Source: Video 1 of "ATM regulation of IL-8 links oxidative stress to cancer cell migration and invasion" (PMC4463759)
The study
The authors use human breast cancer cell lines to ask what the DNA damage response kinase ATM, and oxidative stress inside the cells, have to do with cell migration and invasion. They use wound-healing assays, real-time impedance assays and live imaging of single cells.

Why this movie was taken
It is the untreated control of a pair; in the companion movie the cells receive 10 mM N-acetylcysteine (NAC), a reducing agent. Single cells were followed so that movement could be judged separately from proliferation. The cells are MDA-MB-231, a highly metastatic human breast cancer line, with no drug or siRNA, in a glass round petri dish. Single greyscale panel, apparently transmitted light (the mode is not stated), on an Olympus FV1000 microscope. No fluorescent marker is described; the coloured dots and lines are overlays from manual tracking in ImageJ, each colour marking one cell and its path. One image every 15 min for 6 h (25 frames). No clock or scale bar is visible in the frames supplied.

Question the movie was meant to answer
How do individual untreated cells move over 6 h, and what paths do they take?

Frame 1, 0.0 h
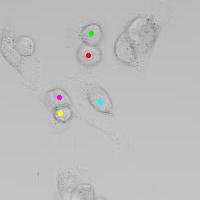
These are MDA-MB-231 breast cancer cells, sparse enough on glass that each has open surface to crawl into. From other work, the line is mesenchymal and lacks classical cadherins (PMC2656544), so contacts are loose and cells migrate largely as individuals. Rac and Arp2/3 drive actin protrusion at the front, integrins grip the substrate, and Rho-driven myosin contraction pulls up the rear. Intracellular oxidants can tune this cycle, for instance by reversibly inactivating tyrosine phosphatases (PMC5587708), and can activate ATM directly (PMC10530080). This untreated dish leaves the cells' own redox state intact, giving the baseline for comparison with NAC.

The population starts in mixed adhesive states. Two tracked cells are round and touching, with no clear protrusions, so they are probably weakly spread; they could be in or just out of mitosis, or still attaching, and one frame cannot decide. In a second tracked pair, a small, round cell abuts a broader neighbour with an arched edge. A very faint, thin process runs out from this pair, most likely from the broad cell, and passes below the fifth tracked cell, which is already elongated and tapers at one end. Untracked neighbours include flattened, granular cells, some in contact with rounder ones. Elongation suggests polarity, but neither direction nor speed of movement can be read yet.

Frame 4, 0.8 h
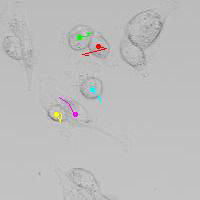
The cells migrate as individuals with little shared direction, and their adhesion changes faster than their positions. The broad cell of the second pair makes the most persistent run, about one cell diameter so far, its body sliding past its small partner along its long, thin process, which ends in a faint fan. This process probably guides or tows the body through a gripping tip.

The small partner elongates, then becomes compact again and doubles back, so its protrusion was not stabilised. The elongated cell holds its shape until about 0.5 h, then rounds up within one interval, its body shifting away from the tapered end. That fits sudden rear detachment under myosin tension, though mitotic rounding remains possible.

In the upper pair, one round cell swings around its partner in one fast step, then becomes oval, while the partner edges the other way. Spreading after division or late attachment would both fit; neither is shown.

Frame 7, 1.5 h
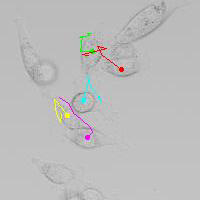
The cells make, break and remake contacts as each one cycles through spreading and retraction. The broad cell's body keeps advancing until about 1.2 h while the tip of its process stays nearly fixed, so the process shortens. This supports the towing idea: a gripping front with actomyosin drawing the body forward. Its run then slows and bends. Its small partner first moves away, then reverses, spreads and meets it again, so their contact was neither stable nor lasting.

The formerly elongated cell turns oval, reaches the upper pair, then springs back about a cell diameter within one interval and rounds up. Retraction after contact could be contact inhibition of locomotion, or simply failed adhesion. Its repeated rounding without division makes the mitotic explanation in my last note less likely.

The upper pair largely parts: one cell runs to another neighbour and flattens, while its old partner shifts and tapers. The large granular neighbour stretches into a spindle, probably polarising. Directions remain individual.

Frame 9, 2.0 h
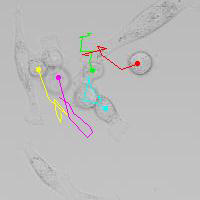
The broad cell abandons its run: it loses its front process, rounds up and travels back past its starting point, so the front I thought was towing it did not keep its grip. Its small partner rounds and retreats the same way, with the larger step after 1.8 h. Recoil could start this reversal, but continued movement of nearly two cell diameters in 15 min suggests weakly attached, perhaps amoeboid-like cells; passive displacement is also possible. Flattened neighbours move less, as stronger adhesion would predict.

The cell that had flattened beside a neighbour also rounds and leaves it; mitotic entry is possible. The repeatedly rounding cell instead becomes oval, then tapers and extends a faint fan away from a round cell now touching it. That points to renewed polarity. The round cell could suggest division, but an untracked neighbour vanishes from its former place, so arrival is likelier. Both paths and contacts remain short-lived.

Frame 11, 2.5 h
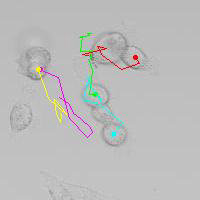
The spread cells now release and contract too, so my link between flattening and low motility at 2.0 h was too simple. The large spindle holds its form until 2.2 h, then shortens by 2.5 h into a compact body beside its former thin end, where it touches a tracked upper-pair cell. That fits sudden loss of adhesion at the far end and myosin-driven recoil toward a tip still attached. The long, thin cell beside the second pair disappears by 2.2 h as a round cell appears near its lower end, probably the same event.

The repeatedly rounding cell advances about one diameter toward its fan by 2.2 h but rounds again, then shifts sideways by only about half a diameter, so the new polarity did not last. Behind it, a neighbour and the other upper-pair cell each seem to shift about one place along the file. Following is possible, though 15 min gaps leave identities uncertain.

The former broad cell joins its partner, and their tracks merge where rounded cells overlap, one out of focus, probably poorly attached. The upper-pair cell touched by the recoiled body turns oval without dividing, weakening the mitotic reading.

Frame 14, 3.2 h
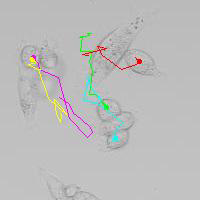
The spread and rounded states are reversible: cells that had contracted now rebuild polarity and re-spread, while the tracked cells travel little. The long, thin cell beside the second pair, which had contracted to a sphere by 2.2 h, shifts upward, lengthens from an oval body by 2.8 h, then becomes long and thin again. The large spindle that recoiled at 2.5 h turns angular, then spreads back into a granular spindle, fastest after 2.8 h. The tracked upper-pair cell touching it enlarges and tapers at the side away from it. Renewed actin protrusion anchored by integrin adhesions would explain these shapes, and their recovery argues against dying cells; contact could help orient them.

In the file, the rear cell advances about three-quarters of a diameter and the leader barely moves, so the three cells bunch up. This fits following, but also simple cell-cell sticking. The second pair stays together while its members rearrange and drift out of focus, probably weakly attached and partly stacked, so their separate tracks are uncertain. A round cell appears against the lower spindle by 3.0 h; its origin is not shown.

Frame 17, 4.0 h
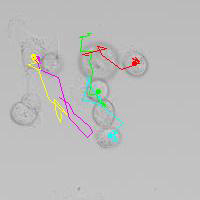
The re-spreading seen at 3.2 h collapses, and most cells are again rounded, with adhesion failing faster than the cells travel. The large granular spindle becomes a broad sphere by 3.5 h and stays round, while its tracked neighbour loses its taper more gradually, becoming oval and then round almost in place. Myosin-driven cortical tension with loss of focal adhesions could do this; in other cells, partial loss of adhesion alone triggers actomyosin-driven rounding outside mitosis (PMC10165398). Mitotic rounding is plausible for the large sphere, but it has not divided. Several cells rounding within an hour makes mitosis an unlikely common cause; shared culture or imaging stress is possible.

In the file, the rear cell backs away by nearly a diameter, up to the large sphere, so the following I suggested at 3.2 h now looks weaker. The middle cell flattens by 3.8 h, then becomes a smooth oval between its neighbours.

The second pair goes against the trend. Its centre barely moves, but at 4.0 h one member turns broad and granular and sends faint material, probably lamella, out ahead of it, so adhesion and polarity are being rebuilt. Below it, elongated cells shorten and round; a faint strand beside the remaining sphere may be a retraction fibre.

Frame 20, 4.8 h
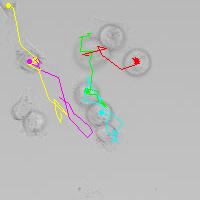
The large sphere has most likely divided, so its rounding at 3.5 h, which I left open, was probably mitotic. By 4.2 h two smaller round cells occupy its place, after roughly 45 min as a sphere; each is about three-quarters of its diameter, close to what halving the volume predicts. The furrow falls between frames, but RhoA-driven actomyosin constriction would cut this fast. The daughters stay round and touching, not yet re-spread. Below the second pair, one sphere also becomes two touching cells, but a hidden neighbour could explain that.

The member of the second pair that began spreading at 4.0 h is a long, granular spindle by 4.2 h, then runs to the edge of the field, covering about 1.7 cell diameters by 4.5 h, its fastest travel in hours. Its partner remains compact and barely moves, although I may have mistaken it for the untracked round neighbour. Elongation and net movement go together here, suggesting restored traction.

The tracked cell beside the daughters stays round, slightly larger and undivided. In the file, the leader flattens and apparently slides up beside the middle one; overlap makes an identity swap possible.

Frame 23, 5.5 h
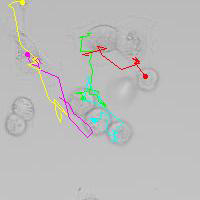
The tracked cell beside the daughters has probably just divided, which would make its long rounding mitotic after all. It holds its place as a large, smooth sphere until 5.2 h, about 1.5 h after it rounded. By 5.5 h its track moves to a clearly smaller round cell nearby, about the size expected from halving the volume. The furrow is not caught, and the sister is uncertain: an out-of-focus body appears on one side, but the granular neighbour it touched at 5.2 h also lies close, so detachment and shrinkage remain possible.

The presumed daughters from 4.2 h are re-forming adhesions. One turns granular at 5.0 h, and by 5.5 h both look broad and faint, with thin material around them, probably lamella.

The runaway cell's run ends at the field edge, where it turns sideways. Its partner loosens into a blurred, irregular form but barely moves. In the file, the rear cell steps out about half a diameter and partly back, and the tracked cell that was formerly elongated, now in the middle, is briefly angular, then a large round cell. These protrusions again bring little net displacement.

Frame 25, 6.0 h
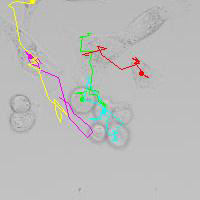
The cells leaving mitosis appear to re-attach, spread and polarise again. The presumed daughters from 4.2 h flatten by 5.8 h; at 6.0 h one is a long, granular spindle pointing away from the other, which is now a very thin, faint sheet. The tracked cell that probably divided by 5.5 h stays round until 5.8 h, then flattens almost in place. Integrin adhesions and Rac-driven protrusion probably rebuild once mitotic cortical tension falls, which favours division over detachment for this cell. Its possible sister leaves its old place, and a tapered cell, perhaps the same one, appears beside the file with a thin process pointing back, then rounds.

The middle of the file, where the track of the formerly elongated cell lies, changes by 5.8 h from one large round cell to two clearly smaller bodies: division of that cell, or a hidden neighbour uncovered. The lower sphere pair flattens briefly and rounds again, so spreading can still fail. The second pair's stay-behind cell elongates but barely moves, while the runaway continues along the edge.

Over 6 h the paths are individual and irregular: short runs, reversals and long local pauses, without a shared direction.

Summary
MDA-MB-231 cells migrate individually by cycles of protrusion, adhesion, contraction and release. From other work, Rac-driven actin, integrins and Rho-driven myosin power this cycle; none is labelled here. Until 1.2 h the broad cell of the second pair advanced along a shortening front process, as if towing itself. By 2.0 h it had rounded and reversed past its start, with its small partner. From 2.2 to 2.5 h spread cells also contracted, then several re-spread by 3.2 h, so rounding was reversible. Most were round again by 4.0 h, when a member of the second pair was already re-spreading; it elongated by 4.2 h and ran to the field edge. One large sphere probably divided by 4.2 h, and the tracked cell beside it by 5.5 h. By 6.0 h the presumed daughters were spreading again, but the file and the lower pair were still mostly round. Adhesion changed more often than the cells made lasting progress, with short runs, reversals and long pauses.

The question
The movie answers it partly. The five tracked cells move individually, along irregular paths without a common direction. Comparing 0.0 and 6.0 h, in round-cell diameters, the runaway ends about five from its start, the upper pair about three and two and a half, and the broad cell a little over two. The formerly elongated cell ends less than half a diameter away despite a path of about ten. Frames at 1.5 and 2.0 h show the broad cell's run and reversal; 4.8 h shows the runaway. Overlap, possible identity swaps, 15 min gaps and probable divisions make some tracks uncertain. No scale bar gives speed, and this control alone cannot show what NAC or ATM does.

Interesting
1. Cells repeatedly round and re-spread without dividing, notably the formerly elongated cell before 5.5 h; two smaller bodies in its place by 5.8 h leave a late division open. Similar cycling appears in the companion NAC and control-siRNA movies, so it is not peculiar to this dish. In other cells, partial loss of adhesion is enough to trigger actomyosin-driven rounding outside mitosis (PMC10165398). Adhesions may be unstable on glass, or imaging may stress the cells. The cycling is fairly certain, the cause is not. Imaging paxillin and F-actin every minute, on collagen versus glass and at lower light dose, would separate these.

2. The second pair's cells travel together while rounded, between 1.5 and 2.2 h. A speck on the glass stays in place, so this is not stage drift, but it could be amoeboid-like migration, recoil or passive transport by the medium; confidence in active movement is low. Reflection interference imaging would show contact with the glass, inert beads would reveal flow, and blebbistatin would test for myosin.

3. The presumed daughters of the large sphere spread unequally, one becoming a spindle pointing away from its sister, the other a thin sheet (6.0 h). Division may reset polarity, and contact may orient it. Division is likely, this orienting role speculative. Histone and Rac reporters, followed through many divisions with and without sister contact, would test it.

